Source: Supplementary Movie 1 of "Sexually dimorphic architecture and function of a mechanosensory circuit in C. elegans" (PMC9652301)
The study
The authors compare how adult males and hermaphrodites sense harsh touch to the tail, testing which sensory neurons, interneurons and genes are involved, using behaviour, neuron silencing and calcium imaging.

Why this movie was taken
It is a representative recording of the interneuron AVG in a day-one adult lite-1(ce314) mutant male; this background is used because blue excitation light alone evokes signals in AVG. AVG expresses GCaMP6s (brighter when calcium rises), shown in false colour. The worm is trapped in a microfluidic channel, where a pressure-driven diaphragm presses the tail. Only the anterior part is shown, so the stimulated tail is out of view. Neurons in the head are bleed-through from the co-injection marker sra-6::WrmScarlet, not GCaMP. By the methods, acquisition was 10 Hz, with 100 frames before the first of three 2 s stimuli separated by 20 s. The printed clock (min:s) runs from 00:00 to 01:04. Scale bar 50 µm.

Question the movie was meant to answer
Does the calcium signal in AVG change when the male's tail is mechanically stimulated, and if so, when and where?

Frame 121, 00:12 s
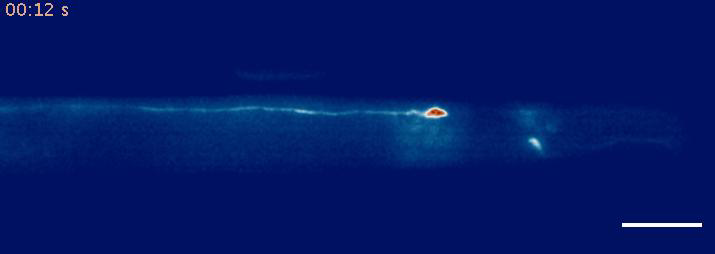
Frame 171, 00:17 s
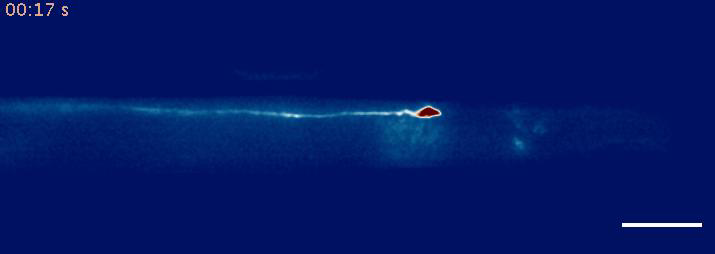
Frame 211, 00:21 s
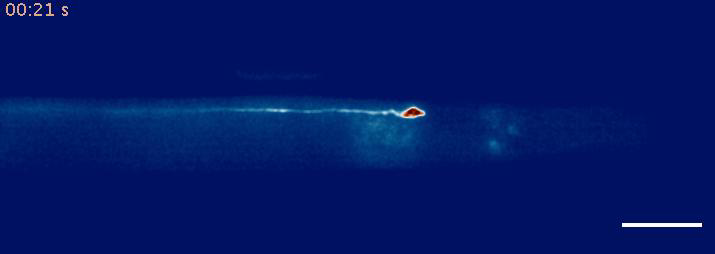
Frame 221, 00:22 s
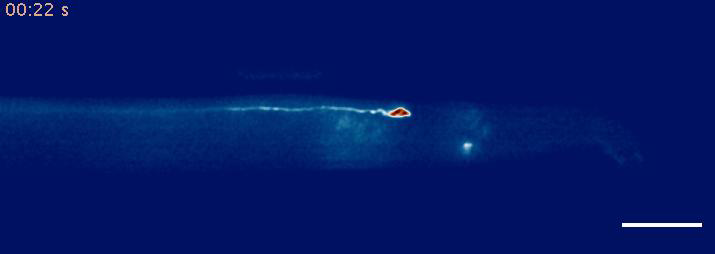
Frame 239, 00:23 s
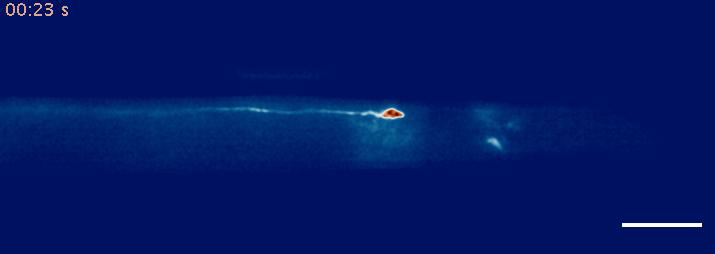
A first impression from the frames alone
AVG calcium outlasts a 2 s tail press by many seconds and has not recovered 20 s later. Frames: after pressure ends at about 12 s, the soma stays at the display ceiling for several seconds. It is still far above its 0-10 s level at 26-31 s. The same plateau and slow fall follow the second press, and the third plateau begins to erode at 64 s. Established: GCaMP6s decays over seconds at most, so indicator kinetics alone fit poorly with elevation lasting 15-20 s. Inference: AVG may hold a touch-induced state through plateau depolarization, recurrent or gap-junction input, or sustained sensory firing. Slow calcium extrusion is the plain alternative. A memory lasting tens of seconds would let a brief tail contact bias male behaviour long afterwards.

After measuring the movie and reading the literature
Touch-evoked AVG calcium fades over ten-odd seconds
After a 2-second press on one male worm's tail, calcium in the AVG neuron fades slowly and is still raised 20 seconds later, which the paper already plots, and the slow calcium sensor may explain much of it, although a prolonged input has not been ruled out.

The tests that would settle the cause cannot be run here: AVG's decay after a direct calcium load, its voltage, or amplitude-matched raw traces across genotypes. What follows separates what is seen from what is inferred.

Seen: in this one male, AVG brightens with each 2 s tail press and has not recovered when the next arrives, in 2 of 2 full intervals. The soma reads 0.64-0.67 of the display range at 30-32 s, against 0.23-0.35 before any press. The near axon keeps 33% and 32% of its rise, the distal axon 18% and 23%. Matching frames for focus leaves the elevation intact.

Seen: the long plateau belongs to the display. The soma is at the false-colour ceiling for 10 s or more after each press. The axon, never at ceiling, has a rounded top of only 2-4 s, then decays with time constants of about 8-11 s distally and 12.5-15 s near the soma, and is still falling before the next press.

Inferred: ordinary clearance reported by a slow sensor is enough for most of this. GCaMP6s in worm touch neurons after a mechanical stimulus decays with a time constant of 8.4 +/- 5.0 s, so the first reader's argument that seconds-scale kinetics fit poorly is not established. The distal axon fits; the near axon lies at or just beyond the slow edge, leaving slightly more signal than even 13.4 s predicts. Three of four free-asymptote fits also allow a raised floor, though they are unstable.

The paper already plots the effect. Fig. 5a's male mean is still about 0.25 before press 2, and Supplementary Fig. 9 repeats the slow fall. The passages I read do not discuss duration.

The individual recordings count partly against simple clearance. By eye, 4 of 12 discernible wild-type male rows are still clearly raised before press 2, some brightening again between presses, while 0 of 12 nmr-1 rows are. Several saturated rows from PHAp::tmc-1 hermaphrodites also clear within the interval. The difference is not significant (p=0.09), rows are not independent animals, and response sizes differ. It leaves NMDA-receptor-dependent prolongation as a live rival at about one in four, and I lowered the main explanation to about 64%.

Light is unlikely in a lite-1 mutant, and mock presses lack the response. The worm's shift of about 40 um toward the tail side cannot be judged with the tail out of view. Nothing here shows that the lingering signal alters behaviour.

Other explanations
1. Prolonged synaptic or network drive (NMDA receptor, recurrent or gap-junction input, sustained sensory firing) adding to clearance: about 27%. For: by eye, 4 of 12 wild-type rows (about 4 of 7 clear responders) are still raised before press 2, against 0 of 12 nmr-1 rows (0 of about 5 responders); some wild-type rows re-brighten between presses. Means agree: wild type about 0.6 to 0.2, nmr-1 about 0.36 to 0.04. Against: Fisher p=0.09 (rows) and 0.08 (responders), not significant; rows are repeated recordings from fewer animals; nmr-1 peaks are smaller; 1 of 12 nmr-1 rows re-brightens before press 3; no re-brightening is evident in this movie's near axon, and the small late rise in the distal axon at about 51-52 s is not matched there.
2. Continued mechanical input as the worm shifts: about 5%. For: the soma moves about 60 px (about 40 um) toward the tail side from 12 to 30 s. Against: axon calcium falls throughout this. The tail is out of view, so not testable.
3. Blue-light activation: about 2%. For: light-related sustained signals in a background without lite-1 mutation (Supplementary Fig. 8). Against: lite-1 mutant here, with no light-evoked AVG rise in another study; no press-locked rise in mock presses.
4. Pure display, focus or bleed-through artefact: about 2%. The flat soma top is a display effect, but the unsaturated axon and focus-matched frames keep the elevation.

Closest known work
PMC9652301 (source; opened in passages, figures, supplements): same cell, stimulus and slow fall. Left over: only the time constants and the saturation check from this movie, and the question of why some recordings stay raised.
PMC10542313 (opened): GCaMP6s tau 8.4 +/- 5.0 s after mechanical stimulation; same indicator and time scale, but touch neurons, single-copy expression and a different device.
PMC12135013 (opened): AVG calcium (jRCaMP1b) rises with blue light through LITE-1, not in lite-1 mutants; no tail touch.
PMC6193023 (opened): AIB sustained calcium through GLR-5 and IP3 stores; receptor-dependent prolongation in another worm interneuron, chemical stimulus.
PMC6162336 (opened): mechanical stimulation leaves arousal lasting 1-2 min through FLP-20 and RID; another cell and time scale.
PMC13691947 (opened, preprint): male AVG branching and behaviour; no AVG calcium in passages found.
PMC5940728 (opened, keywords gave no match): ray-neuron touch responses, per abstract.

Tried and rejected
Soma decay fits: rejected because pixels are at the display ceiling for about 10 s or more. My earlier wording that the axon shows no plateau: corrected to a 2-4 s rounded top. Free-asymptote fits: unstable (near axon -0.009 after press 1, 0.046 after press 2; distal 0.053 and 0.034), so three of four allow a raised floor above baseline and a slow extra component is not excluded. Third-response tau: 17 s from the peak but 11.3-11.4 s from 3 s later, on a truncated trace; slower than presses 1 and 2 distally and now reported. Focus or rotation as the cause: rejected, though on only 14 baseline frames. Counting kymograph rows for a genotype difference: suggestive, not significant. No published AVG touch kinetics found beyond the source paper. One script failed on formatting and was rerun.

